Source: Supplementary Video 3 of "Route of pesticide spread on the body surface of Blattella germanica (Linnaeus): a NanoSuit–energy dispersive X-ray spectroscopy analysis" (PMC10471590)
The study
The authors put small drops of a non-poisonous, pesticide-mimicking oily liquid on third-instar German cockroach larvae (about 6 mm long) and ask what paths it takes over the body surface. The liquid is 5% polydimethylsiloxane (silicone oil) in n-paraffin, and is colourless and transparent.

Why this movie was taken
It is a direct light-microscope view of liquid applied to the lateral plate in the posterior segments (application site no. 6), seen from the side. In the efficacy tests, larvae were lightly cold-anaesthetised, taped down, and given 0.2 µL from a glass micropipette. Single colour view with black bars at the sides; no fluorescent marker or dye, so liquid can be seen only through changes in shine, reflection or outline. It is called time-lapse; the methods cite a 1000-fps high-speed camera and LED lighting, but this movie's actual frame rate, playback speed and scale are not given. No structures are labelled in the frames; which end is anterior and what the large translucent object at right is are not stated.

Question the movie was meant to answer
After liquid is applied at this site, does it move over the body surface, and if so where and how?

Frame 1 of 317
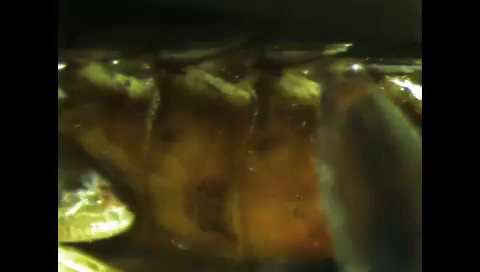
The larva's abdomen is a row of overlapping hardened plates joined by soft, folded membrane, which lets the segments telescope and bend. Here the plates meet at two clear borders running down the flank, and the plate margins stand out as pale, oblique ledges along the upper edge of the body. The brown-orange flank shows through thin cuticle; the dark patch low on it could be gut contents, pigment or a shadow.

In cockroaches, the outermost cuticle carries a hydrocarbon-rich lipid layer that limits water loss and sheds water. An oil of low surface tension should wet that same layer readily, and the grooves between plates could draw it along by capillarity. That matters because the spiracles, the openings of the air-filled tracheae, lie along the sides of the abdomen. None can be identified with confidence here. The experiment asks whether oil placed on the lateral plate stays put, spreads as a film or follows these folds.

At this moment the surface looks largely unwetted: the segment borders carry only scattered glints, with no continuous sheen or meniscus, although a thin transparent film could escape notice. The blurred, tapering object against the flank is probably the glass micropipette, so delivery may be imminent or just beginning.

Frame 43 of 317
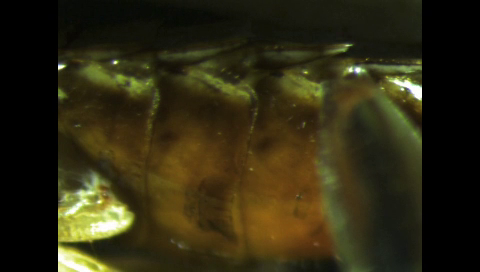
The larva's flank holds still and shows no advancing oil front. The plates, their borders and the surface glints keep their positions, as expected in a cold-anaesthetised, taped animal. Each picture is held for about six frames, so this stretch contains few distinct moments and a quick movement could be missed. The borders still carry separate beads of light, not a continuous meniscus.

The light on the cuticle beside the translucent body is nevertheless changing. The pale ledge touching its shoulder loses roughly a sixth of its brightness, the neighbouring ledges lose less with distance, and a second highlight appears briefly beside the bright point at the apex. Because the cuticle is motionless, this reports either light thrown by a body that is changing shape or angle, or a liquid film reducing scatter from pale cuticle. The gradual fall with distance favours the first.

The sharper detail, which comes mostly from the image clearing after the first frame, shows a diffuse dark spot at a similar height on two neighbouring segments, each just beyond a border. That repetition suggests segmental anatomy, perhaps pigment or a muscle attachment. A similar spot sits near the side of each ventral plate in the paper's ventral view, so this flank is probably the side of the ventral plates. No opening is resolved.

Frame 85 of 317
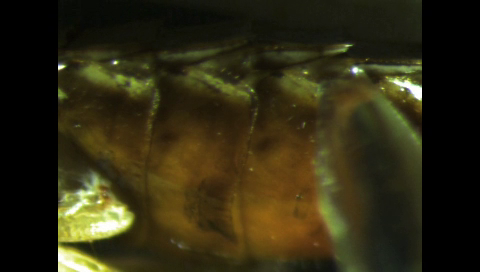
The larva's flank stays motionless and its two exposed folds show no visible wetting. The segment borders keep the same separate beads of light, and the small glints on the neighbouring plates stay sharp and in place. A spreading oil film would be expected to merge or shift these reflections, although a very thin film cannot be excluded.

The change is confined to the translucent body and the cuticle beside it. The body's lower margin facing the flank brightens gradually by about a quarter. The pale ledge at its shoulder goes on dimming, to about two-thirds of its early brightness, but more and more slowly; ledges farther away dim progressively less. The broadened highlight at the apex shrinks back to a compact point. With the cuticle still, posture cannot explain this. A pipette shift or tilt, or liquid on it changing its curvature, could redirect light in this way, and a thin film wetting the pale ledge is a further possibility. No sharp wet edge crosses the ledge, so the graded loss looks more like altered illumination than an advancing front. Capillary transport along the folds remains undemonstrated.

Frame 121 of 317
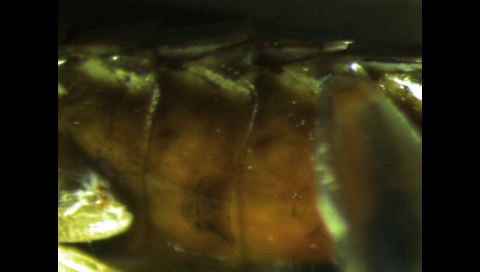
The larva's abdomen starts to change shape near the end of this stretch, from about frame 109. The dorsal plate margins rise while the lower outline sinks, so by 121 the abdomen looks about 3% deeper, and the lower flank shifts slightly away from the translucent body. Weak muscle activity, a slight roll of the body or a tug on the cuticle could each start such a movement. The beads in the fold farther from the body brighten as the flank moves, which fits a changing cuticle angle.

The translucent body is changing optically as well. Its dark core retreats from its rounded upper end, slowly before the flank moves and faster as it moves, so the cuticle's brown tone shows through more of it, while its lower rim keeps brightening. Because the rim brightened while the cuticle was still, posture is not the whole cause. Liquid changing its surface curvature, or a tilt of a glass tip, could begin it, and the moving flank behind could then add to it. Delivery is not proven.

The two folds keep separate beads with no continuous meniscus leading from the body, so capillary spread along them remains undemonstrated.

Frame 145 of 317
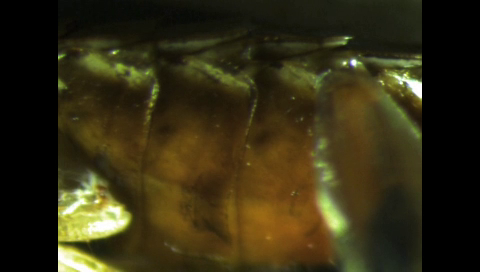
The larva's abdomen keeps deepening at a steady pace. Its upper margins rise while the belly outline stays low, so the flank now looks about 6% deeper than at rest, and the lower parts of both folds shift a little farther from the translucent body. The probable leg moves much less and the body's outline stays nearly still, so this is not simple drift of the view. The back-plate margin and the upper edge of the flank plates rise together, with no visible widening between them. A slight roll of a flattened abdomen would do this; weak muscle activity or a passive tug remain possible.

The bright point above the body rises with the plate margin, and a second glint appears beside it. It therefore probably sits on the cuticle, not on a pipette tip. The new glint could be wetting or merely a changed cuticle angle.

The beads in both exposed folds brighten as the abdomen deepens, most clearly in the fold farther from the body, but they stay separate and in the same places. That fits facets turning toward the light better than oil filling the groove. Inside the body the dark core keeps receding, now in step with the abdomen's movement, so a changed background or refraction may contribute as much as liquid redistribution.

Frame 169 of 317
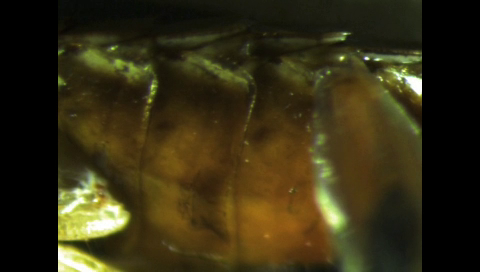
The abdomen deepens a little further as its upper margin keeps lifting, while the lower flank rises less and the folds shift farther from the translucent body. Abdominal pumping ventilates other cockroaches (PMC7563770), and in cockroaches generally a deeper abdomen goes with inspiration. Here, however, the back-plate margin and the upper edge of the flank plates rise by the same amount, so the joint between them does not visibly open. A slight roll that lifts the near side explains that simply; ventilation or a passive tug is not excluded.

The clearest event is at the body's apex. The bright point there fades, the first small glints appear on the dorsal ledge just beyond the apex, which had been evenly pale, and small beads appear along the body's upper rim. The pale ledge at its shoulder darkens further at the same time. Surface angles are changing here, perhaps as the cuticle tilts, perhaps as a meniscus reshapes near the dorsal margin.

The upper near edge of the body now shifts roughly with the adjacent cuticle, which fits contact by a drop or wetted tip but does not prove it. The fold beads brighten further with the deepening, yet stay separate, so no oil has visibly entered the exposed folds.

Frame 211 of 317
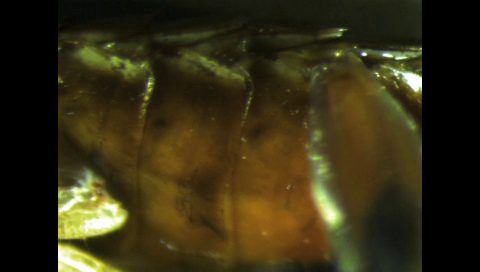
The larva's abdomen reaches its deepest profile in this stretch, about 8% deeper than at rest, and its lift slows almost to a stop. The dorsal margins, folds, surface specks and the translucent body's upper edge all move slightly upward and away from the body's side. The dorsal margin moves most; the probable leg and belly outline move less than half as far upward. Drift of the view therefore cannot explain all of it. A small roll or slow movement of the larva, or passive dragging, fits better. The joint motion fits the body touching the cuticle but does not prove it.

The clearest local change lies along the dorsal ledge beyond the body's apex. One glint stays beside the apex while a second separates from it, quickly at first and then hardly at all, and further elongated glints appear beyond it, so the bright area on the ledge grows several-fold. Liquid drawn along this ledge, slowing as it advances, could do this, as could a slight tilt of glossy cuticle.

The beads in the exposed folds are brightest now, more than twice their resting contrast in the fold farther from the body, but remain separate and in place. If oil is moving, it has not visibly entered these folds, and any spread is probably along the dorsal margin beyond the translucent body.

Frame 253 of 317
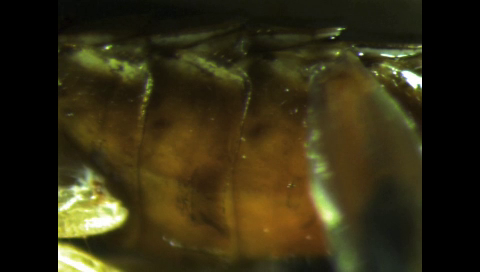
The larva's abdomen begins to flatten, at first from below. The belly outline rises and shifts toward the translucent body while the upper margins stay nearly level and move slightly away from it, so the flank loses a little of its added depth and seems to tilt. The probable leg rises slightly but hardly moves sideways, which argues against simple drift. A small roll of the body, weak muscle activity or passive tugging could produce this, and no breathing cycle is apparent.

Along the dorsal ledge beyond the apex, previously separate reflections stretch and join into a nearly continuous bright strip. A liquid surface smoothing out along this edge would do this, but so would the changing angle of glossy cuticle.

Elsewhere the optical changes go into reverse with the posture. The beads in the exposed folds dim again without having joined, so their earlier brightening was probably a matter of cuticle angle, not of oil filling the grooves. Inside the body, the warm window onto the flank narrows as the grey zone widens back toward it. This weakens a reading of steady liquid redistribution and makes changing refraction more likely. The ledge strip does not fade with them. Oil entry into the two folds is still not visible.

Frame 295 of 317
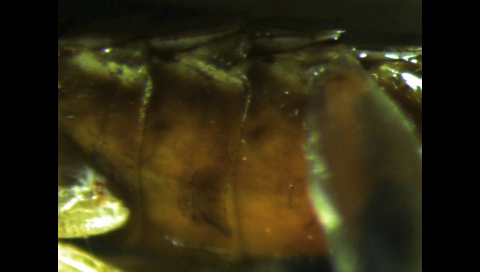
The larva's abdomen flattens slowly: its upper margins sink gradually while the belly outline stays almost level or rises a little. About half of the added depth has now gone. The probable leg barely moves, so drift of the whole view is unlikely. Since the same margins rose earlier, a slow lift and return is plausible. The back plates and the upper edge of the flank plates sink together, as they rose, which suits a roll of the body or passive relaxation. In cockroaches, drawing dorsal and ventral plates together drives expiration, but that closing is not seen here, and there is no repeated rhythm.

On the dorsal ledge beyond the translucent body, the nearly continuous strip breaks back into separate glints as the plates sink. Tilting alone could split it. Yet the total bright area on the ledge does not shrink, whereas the fold beads keep dimming toward their resting level. The ledge is therefore not simply following posture, and a reshaping wet film there remains possible.

Inside the body, the grey zone continues to narrow the warm window, consistent with changing refraction or liquid shape. The two exposed folds keep separate beads, with no visible oil entry.

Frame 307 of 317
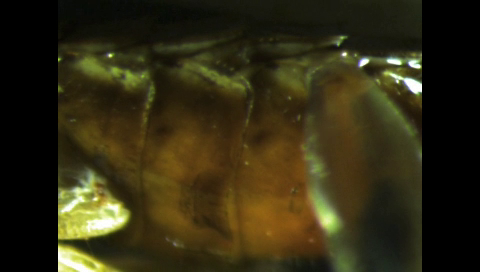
The larva's abdomen drops abruptly after its slow flattening. The upper margins sink in two large steps, several times faster than just before and up to two or three times faster than they rose. The lower flank sinks less and the probable leg less still, so the abdomen keeps getting shallower and is now close to its resting depth. The folds also swing back toward the translucent body. Sudden muscle relaxation, a roll back to rest or release from a passive tug could each do this; one cycle shows no rhythm, so it cannot be called a breath.

The translucent body's near edge does not follow the returning cuticle, and its upper part even edges over the plate, so the earlier suggestion of adhesion weakens. A held pipette in front of the flank fits better, though a spreading contact line could also cover cuticle.

As the plates sink, a bright point returns at the body's apex, the beads on its upper rim fade, and the shoulder ledge brightens. These reflections follow posture. The glints on the dorsal ledge do not: they stay separate but become larger and brighter. Some lasting wetting of that ledge is therefore possible, along with a changed tilt. The fold beads have dimmed nearly to their starting contrast without a continuous meniscus, so they give no sign of oil entry.

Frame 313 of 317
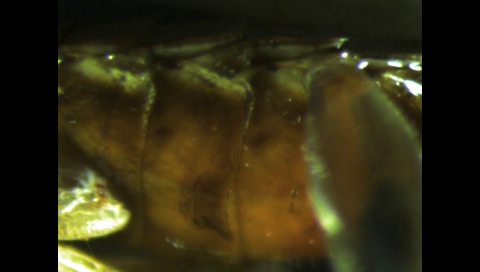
The larva's abdomen is still flattening, by about as much as in the preceding step: the upper margins and the specks on the upper flank sink together, the lower flank sinks less, and the probable leg and the translucent body's near edge hardly move. Its depth is now within about 2% of the resting value, although the larva remains displaced slightly away from the translucent body. This continues the fast return from the single lift seen earlier. A roll back to rest or passive relaxation fits, because the back plates and the upper edge of the flank plates still move together; weak expiratory movement is not excluded.

The bright point at the body's apex sharpens and brightens as the plates sink. The dorsal glints move down with the plates without joining, so there is no advancing front at this moment. They remain large even though the abdomen is nearly back in its early posture, when this ledge was evenly pale. That leaves lasting wetting of the ledge possible, though the larva's posture has not returned exactly. The two exposed folds keep their beads at about their original contrast with no continuous meniscus. Capillary spread into them is therefore still not visible, although a thin transparent film, or flow hidden behind the body, cannot be excluded.

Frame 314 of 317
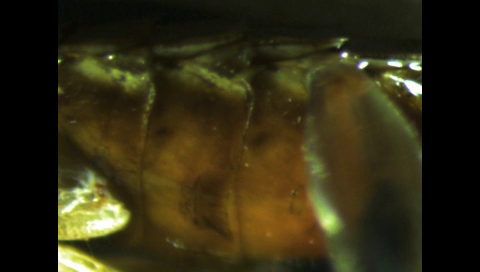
The larva shows nothing new here, because this frame repeats the picture before it: each picture in the movie is held for about six frames. The stillness therefore says nothing about whether the plates have finished sinking, and it neither supports nor excludes a twitch or a rapid movement of liquid.

The repeated picture confirms the state already described. The two exposed folds carry separate beads of light, the glints stand along the dorsal ledge beyond the translucent body's apex, and no continuous wet edge leads from the body onto the exposed flank. A thin, colourless film could still go unseen.

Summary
The larva's abdomen is a chain of hardened plates joined by folded membrane. An oil that wets its waxy cuticle could spread as a film or be drawn along the folds by capillarity. Each picture is held for about six frames and no frame rate is given, so times are frame numbers. To about 108 the abdomen stayed still, yet the translucent body (pipette or drop) brightened along its lower rim and the pale ledge at its shoulder lost about a third of its brightness. From about 109 to 211 the abdomen deepened by about 8%: the upper margins rose most, while the belly outline first sank and then began to rise. It then flattened, slowly until 300 and abruptly from 301, ending near its resting depth but slightly displaced. The fold beads and the body's dark core changed and reversed with this posture. Glints that first appeared on the dorsal ledge beyond the body's apex around 162 did not reverse.

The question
The movie answers this only partly, and weakly. In the two exposed folds the beads brightened as the abdomen deepened (more than doubling in contrast in the farther fold), dimmed almost to their starting contrast as it flattened, and never joined. That behaviour follows cuticle angle, so visible transport along these folds is not supported. The best candidate for movement is the dorsal ledge. It was evenly pale at 121 but carried several large glints at 313, although the abdomen had a similar depth. Capillary spread along that edge is plausible, but the larva had not returned exactly to its earlier position, so residual tilt could contribute. No deposition or advancing front is seen, and a thin transparent film could have escaped notice.

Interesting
First, the abdomen makes one lift and return, with the fall at the end up to two or three times faster than the rise. The back plates and the upper edge of the flank plates move together, so the joint between them does not visibly open. A roll of the flattened body is the simplest reading; residual ventilation or a tug is possible. I am confident of the shape change, not of its cause. Timed imaging with and without a pipette, with carbon dioxide recording, would test it.

Second, the translucent body and its surroundings change before the cuticle moves, so posture is not the whole cause. In the paper's ventral view a similar body loses over 90% of its bright highlight area. Liquid changing shape or a tilting pipette could do both. Late on, the upper near edge also comes to cover a little more cuticle. Dyed oil and a dry-pipette control would separate these.

Third, diffuse dark spots recur on neighbouring segments, and similar ones lie well within the ventral plates of the larva in the ventral view. Pigment, an internal organ or a muscle attachment is therefore likelier than spiracles, which lie along the sides of the abdomen. The spiracles matter because silicone lotion has been found deposited in those of head lice (PMC2652450). Electron microscopy and fluorescent oil would show whether liquid reaches them here.

